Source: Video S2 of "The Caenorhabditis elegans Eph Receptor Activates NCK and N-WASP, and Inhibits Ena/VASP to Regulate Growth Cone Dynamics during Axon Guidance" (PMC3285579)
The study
The authors use genetics and protein-binding assays to ask how VAB-1, the only Eph receptor tyrosine kinase in C. elegans, acts on the actin cytoskeleton of growing axons. They work mainly on PLM, a mechanosensory neuron with its cell body in the tail and an axon that grows anteriorly.

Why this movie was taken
To look at a living growth cone when the receptor is always on. The animal carries mec-4::myr-vab-1, a constitutively active (myristoylated) VAB-1 made in the mechanosensory neurons; a wild-type movie is the comparison. The neuron is seen with a mec-4::gfp reporter, shown here in greyscale; GFP shows the neuron's shape, not actin or VAB-1. The larva is a newly hatched, anaesthetised L1 on an agarose pad, imaged by confocal microscopy. Single panel, 20 frames, 30 s apart, about 10 min. No clock, labels or scale bar in the first and last frames; body orientation is not marked.

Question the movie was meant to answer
What shape does the PLM growth cone have, and does its shape, position or any protrusions change over minutes when VAB-1 is constitutively active?

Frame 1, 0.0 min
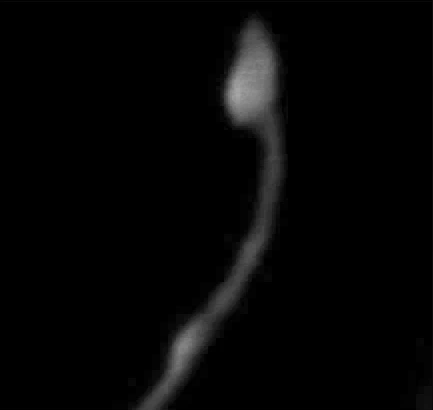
PLM is a touch-receptor neuron whose axon grows forward from the tail, led by a growth cone that is still present around hatching; in other work PLM growth cones become rarer between 1 and 16 h after hatching as outgrowth stops [PMC11642917]. In growth cones generally, branched actin networks push out broad lamellipodia, bundled filaments push out filopodia, and microtubules consolidate the axon behind. Guidance receptors tip the balance between protrusion and collapse. VAB-1 normally signals when it binds ephrin on neighbouring cells; the myristoylated form is probably held at the membrane and signals without ligand, so the neuron may behave as if it were meeting a stop or turn cue everywhere. The movie asks whether such a growth cone still extends and explores.

At the start, the axon ends in a compact, teardrop-shaped swelling, about two and a half times as wide as the shaft, that tapers to a single blunt point. I take this as the growth cone, because no process continues beyond it, whereas the PLM cell body bears both an anterior and a posterior process [PMC10470942]. It shows no distinct filopodia, so its edge seems quiet, but very thin protrusions could hold too little GFP to register. The swelling is brightest toward its base, probably because the cytoplasm is thickest there. Farther back, the curved shaft carries a small varicosity, perhaps accumulated cytoplasm or cargo. One frame cannot tell a stalled growth cone from a paused one.

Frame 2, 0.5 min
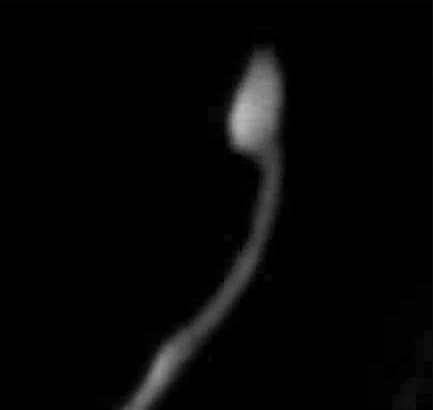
PLM neither extends nor retracts measurably in these 30 seconds. The tip, the swelling and the varicosity are all displaced together with a slight rotation, and the distance from varicosity to tip stays about the same. This is best explained by the larva shifting under the objective, since a retracting growth cone would close on the varicosity. The varicosity therefore serves as an internal landmark for judging advance, although it could itself move if it holds transported cargo.

The growth cone keeps its compact teardrop shape, with no visible new filopodium or lamellipodial lobe. That fits low actin-driven protrusion at its edge, as expected if constitutive VAB-1 signalling favours a collapsed state. In the wild-type comparison movie, the PLM growth cone carries lobes or finger-like side processes and visibly reshapes them from one 30 s frame to the next, so a smooth outline is not what a control growth cone shows. The slight brightening at its base probably reflects a change in focus, not cytoplasm flowing in, because the shaft brightens too.

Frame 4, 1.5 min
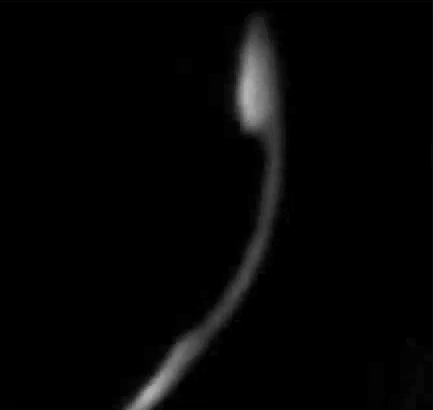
The terminal swelling becomes slimmer and longer in outline over this minute: its width falls by roughly a quarter while its tapered front draws out. Its tip ends about 6% farther from the varicosity, but the shaft behind the swelling lengthens by about the same proportion, and most of the tip's forward displacement is shared with the swelling's base as the larva shifts. Actin-driven advance would lengthen only the front, so the neuron has more probably tilted flatter into view. Rotation also explains the slimming well, because the swelling now sits beside a faint band that continues the line of the shaft, as if an asymmetric bulge were being seen more edge-on, and it stays just as bright at its core while narrowing.

The swelling still sends out no visible filopodia or side lobes, so the case for a quiet edge under constitutive VAB-1 signalling holds, though thin protrusions could go undetected. The varicosity also looks longer and less distinct, making it a weaker landmark than I suggested. The off-centre join with the shaft suggests that the growth cone has spread mainly to one side of the axon's line.

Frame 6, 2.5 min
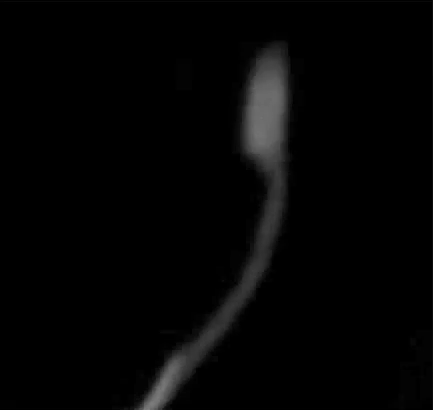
PLM still makes no measurable advance or retreat. The whole neuron is carried one way in the first 30 seconds, far enough for the tip to meet the edge of view, and back past its earlier position in the next, and the swelling, shaft and varicosity travel together. The distance from varicosity to tip returns to within about a percent of its earlier value, so the larva is moving and the axon is not growing or retracting.

The swelling's slimming at 1.5 min has partly reversed: it is broader and more even in GFP, its tip is blunter, and the faint band beside it has merged into its flank. A reversal this quick, during body movement, favours rotation or refocusing over actin-driven stretching, though subtle remodelling could hide beneath it. The overall dimming is probably focus too.

No filopodium or side lobe appears, consistent with a quiet edge under active VAB-1. The varicosity is again a clear shoulder, with a brighter process beyond it, about twice as bright as the shaft, so it remains usable as a rough landmark.

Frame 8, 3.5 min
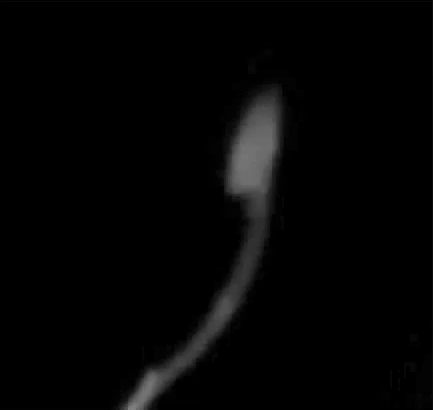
PLM's terminal swelling still shows no sign of advancing. The swelling, shaft and varicosity are carried backward together, mostly in the second 30 seconds. The distance from varicosity to tip falls by about 6%, but the swelling nearly keeps its length and most of the loss lies along the shaft, which also bends more. That fits the larva flexing or tilting so the axon is foreshortened better than a growth cone withdrawing its leading edge, though slight retraction or movement of the varicosity cannot be excluded.

The swelling tilts and its base squares off into a corner overhanging the shaft. This is probably the same asymmetric bulge seen from a new angle; a small change in the cell's edge is possible. Its GFP dims and then recovers, as expected from focus drift. A faint thickening midway along the shaft lies at about the distance from the varicosity where a weaker one showed in the first 30 seconds, so a lasting feature coming back into focus is likelier than newly gathered cytoplasm or cargo. No filopodium or side lobe forms, so the edge remains quiet, consistent with, but not proof of, VAB-1 suppressing protrusion.

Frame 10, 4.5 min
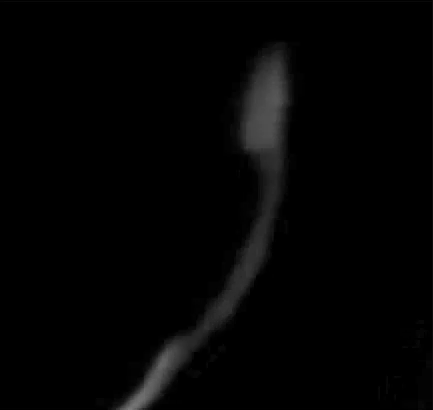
PLM's terminal swelling still neither advances nor withdraws. The swelling, shaft and varicosity all shift tipward, mostly in the second 30 seconds, and the distance from varicosity to tip ends only about 3% longer, regaining part of what it had lost a minute before, while the swelling keeps its length. The body is therefore carrying the neuron along, and the small gain lies in the shaft, as a change of tilt would give.

The swelling's squared base now slopes more gradually into the shaft, and the faint band along its flank returns. This recurrence favours an asymmetric bulge seen at changing angles and focus over repeated remodelling by actin. GFP dims in the swelling and shaft, which also blur, while the process behind the varicosity stays brighter, as expected if the neuron tilts through the focal plane.

The shaft's thickening now ends nearer the varicosity. Cytoplasm or cargo could have moved backward, but a different stretch in focus is as likely. No filopodium or side lobe appears, extending the quiet edge to 4.5 minutes.

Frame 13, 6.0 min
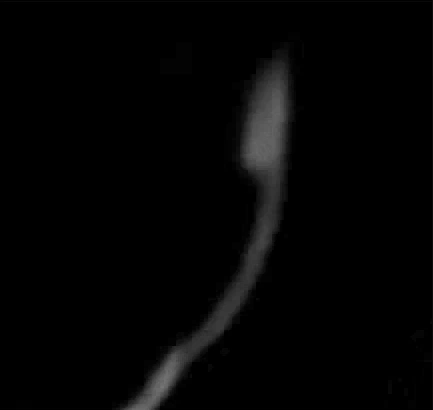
PLM's terminal swelling still makes no clear net advance or withdrawal. The whole neuron is carried tipward by 5.0 min, shifts slightly sideways by 5.5 min, then is carried back by 6.0 min, which again points to movement of the larva. The distance from varicosity to tip ends within about 1% of where it began, so no lasting extension shows.

The swelling narrows by about a quarter while displaced and broadens again as the neuron returns, and its core is brightest relative to the shaft when it is slimmest. A flattened growth cone turned edge-on would look both slimmer and brighter, so rotation explains this cycle better than collapse and regrowth of the actin edge. It ends with a finer, dimmer point, where slight tip extension is possible but a thin apex coming into view is as likely. No separate filopodium or side lobe emerges, consistent with active VAB-1 keeping protrusion low.

The shaft is now nearly uniform in width, and the varicosity's shoulder has softened. The earlier thickening therefore gives little support for moving cargo; it was more probably a matter of viewing angle or focus, although material could have dispersed.

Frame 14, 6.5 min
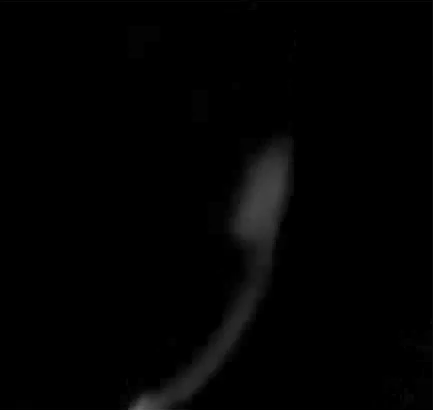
PLM is carried sharply backward, the largest displacement so far, probably because the anaesthetised larva flexes or tilts. The swelling, shaft and varicosity all shift, and the shaft curves more. The tip moves farther than the varicosity, so the distance between them falls by roughly 8%, though this is a rough figure with the varicosity now at the edge of view.

Unlike at 3.5 min, the swelling itself looks a little under a tenth shorter, so a small retraction of the growth cone, with actin disassembling or contracting at the leading edge, is possible. But the shaft behind it shortens by about the same proportion, which a withdrawing leading edge would not cause. Foreshortening and defocus explain both more simply: GFP fades along the swelling and shaft together, and the thinnest, dimmest part of the tip would drop out first. The fine point seen at 6.0 min is gone, which weakens the case that it was lasting extension.

The base's sharp corner softens as the swelling tilts, and no filopodium or side lobe is discernible. Such dim GFP makes this frame weak evidence for a quiet edge under active VAB-1.

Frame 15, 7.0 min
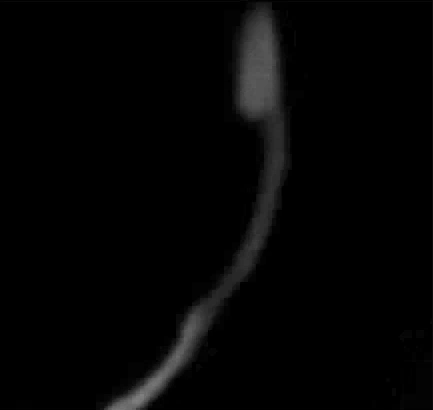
PLM is carried sharply tipward, more than reversing the previous displacement: swelling, shaft and varicosity all travel together, so the larva has probably flexed or slid back. The distance from varicosity to tip recovers by roughly 10%, to at least its 6.0 min value, and both the shaft and the swelling regain their lost length. This makes the possible retraction at 6.5 min unlikely. The tip now just meets the edge of view, so its end may be cut off and neither fresh extension nor a fine protrusion there can be judged.

The swelling is about as wide as before but stands more in line with the shaft's front stretch, and its rounded base overhangs a shaft that joins along one flank. GFP is brighter and the outlines sharper, so tilt and refocusing probably reveal the same asymmetric bulge rather than actin building a new rear lobe. The varicosity is again a distinct shoulder, so its earlier softening was probably not dispersal. No filopodium shows along the visible flanks, which again fits, without proving, low protrusion under active VAB-1.

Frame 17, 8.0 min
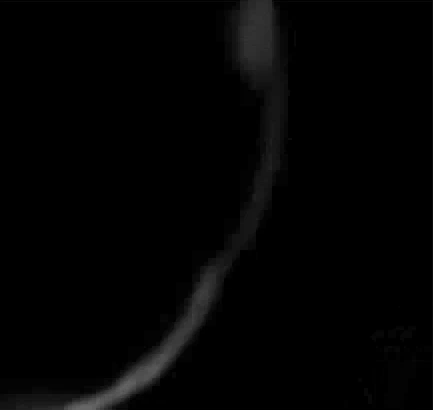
PLM is carried farther tipward in two steps, with the swelling's base, shaft and varicosity moving together, so this is again the larva flexing or drifting, not axon growth. The tip leaves the view by 7.5 min and stays out, so advance, withdrawal and protrusion at the leading edge can no longer be judged.

The distance from the varicosity to the swelling's base shortens by only about 4–5%, nearly all in the first 30 seconds. The GFP in the swelling and shaft dims and blurs over the same minute, so tilt through the focal plane explains this better than the shaft contracting. The base's loss of its sharp overhang fits the same tilt.

The varicosity briefly stands out as an abrupt, square-shouldered step before softening again. That shape suggests it may be a change in process calibre, or even the end of a second process alongside, more than cargo in transit. The visible flanks form no filopodium or lobe, but such dim signal adds little to the case for VAB-1 suppressing protrusion.

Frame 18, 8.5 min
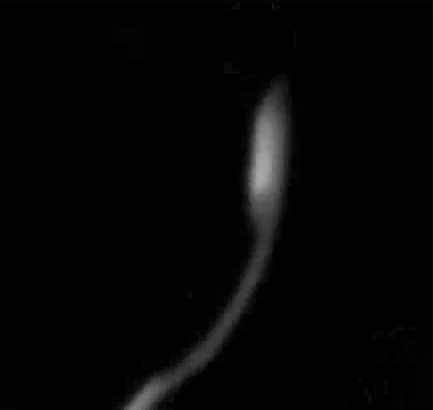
PLM is carried far backward in 30 seconds, with swelling, shaft and varicosity moving together, so the larva has probably flexed or slid back and the axon has not withdrawn. The varicosity also swings sideways, but its distance from the swelling's base stays within a few percent, slightly longer if anything. That favours tilt over shaft contraction for the shortening at 8.0 min.

The tip returns to view as a single tapered point with no process beyond it, so no long, lasting protrusion formed while it was hidden; a brief one could have been missed. GFP is now much brighter and the flanks are smooth, making this stronger evidence for a quiet edge under active VAB-1, though very thin filopodia could still escape detection.

The swelling is slim and its base funnels almost evenly into the shaft, with the brightest GFP confined to a core along one flank. The slimming and the bright core go together, as they did at 1.5 min, which suits a flattened growth cone seen edge-on, where more cytoplasm lies along the line of sight.

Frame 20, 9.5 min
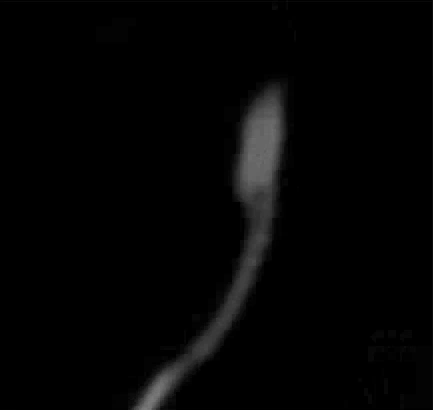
PLM ends the movie with no demonstrated net advance. By 9.0 min the swelling is carried tipward and drawn out, then by 9.5 min its tip falls back while the varicosity moves much less. The tip-to-varicosity distance rises by roughly 8–12%, then returns to within about 2% of its 8.5 min value. Shared drift alone cannot explain that, but the swelling and the shaft behind it both lengthen by about a tenth and both shorten again. A growth cone stretching and then withdrawing through actin remodelling should change the front alone, so tilt or flexing is likelier, with a softer varicosity at 9.0 min adding some uncertainty. GFP also becomes dimmer and more even by 9.5 min, and the broader swelling regains the overhanging base seen earlier.

No filopodium or side lobe resolves, only the same tapered swelling. Over 9.5 min this supports a compact, quiet ending under active VAB-1, perhaps because protrusion is suppressed. The wild-type comparison movie, by contrast, shows a lobed growth cone with side processes that extend and withdraw over a minute or two, which strengthens the link to VAB-1, although that is one animal of each kind. Body movement could still hide slow growth or retraction.

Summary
PLM's growth cone turns guidance signals into actin changes. In other C. elegans growth cones, the Arp2/3 complex and UNC-34/Enabled both promote new filopodia [PMC2762468], while microtubules consolidate the axon behind. Constitutively active VAB-1 probably gives the neuron a stop-like signal everywhere; it has been suggested to act through NCK-1 and WASP [PMC3410845], but this movie reports neither. A myristoylated netrin receptor likewise leaves VD growth cones small with very few filopodia [PMC4302909].

At 0 min the axon ends in a compact, tapered swelling with smooth flanks. That form persists to 9.5 min, with no resolvable filopodium or side lobe. From 0.5 to 6.0 min, the swelling, shaft and varicosity are mostly carried together, so the larva moves while the axon shows no clear growth. Larger excursions follow at 6.5–8.5 min. The tip meets the edge of view at 2.0 and 7.0 min and is out of view at 7.5–8.0 min. Slimming at 1.5 min, shortening at 6.5 min and lengthening at 9.0 min all reverse, and both length changes involve the shaft as much as the swelling, favouring tilt over actin remodelling.

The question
Under active VAB-1, the PLM growth cone is a compact teardrop or spindle tapering to one end, and no protrusion resolves at 0, 2.5, 8.5 or 9.5 min. The tip shows no net advance: its distance from the varicosity ends within about 2% of its starting value, having varied by roughly 10% either way with tilt. The wild-type comparison movie looks very different: its growth cone is lobed, with finger-like side processes that extend, withdraw and merge from frame to frame for about 15 min. Its outline typically fills about 70% of the smallest convex shape around it, against 94–98% here whenever the tip is in view. Active VAB-1 is therefore associated with loss of visible protrusion and reshaping, in one animal of each kind. Slow growth, slight retraction, very thin filopodia and events while the tip was hidden remain possible, and advance was not compared with wild type.

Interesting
1. The shaft joins the swelling along one flank, with the base overhanging (0, 6.0, 7.0 min), and the swelling often looks brighter relative to the shaft when slim (1.5, 5.5, 8.5 min). The growth cone may be a flattened paddle spread to one side of the axon and seen edge-on at times. Wild-type side processes also arise mainly from one flank, so this one-sidedness may be normal and only the protrusions lost. I am confident of the join, moderately of the paddle. A cell body is unlikely, because PLM's soma bears processes at both ends. Z-stacks would test the shape.

2. The varicosity marks a lasting step in most frames: the process behind it is about twice as bright as the shaft but little wider (2.5, 6.0, 9.5 min). It could mark a calibre change, stored cargo or overlap with a second process, whose blunt end the square shoulder at 7.5 min suggests. My confidence is high for the step and low for its cause. Z-stacks with single-neuron, vesicle and microtubule labels would separate these.

3. At 9.0 min the neuron lengthens by roughly a tenth between varicosity and tip, then returns by 9.5 min. Brief extension and withdrawal by actin is possible, but shaft and swelling change together, so tilt is likelier; confidence in real growth is low. Fast volumetric imaging with an actin reporter and fixed body landmarks, in wild-type and myr-VAB-1 larvae, would test it.

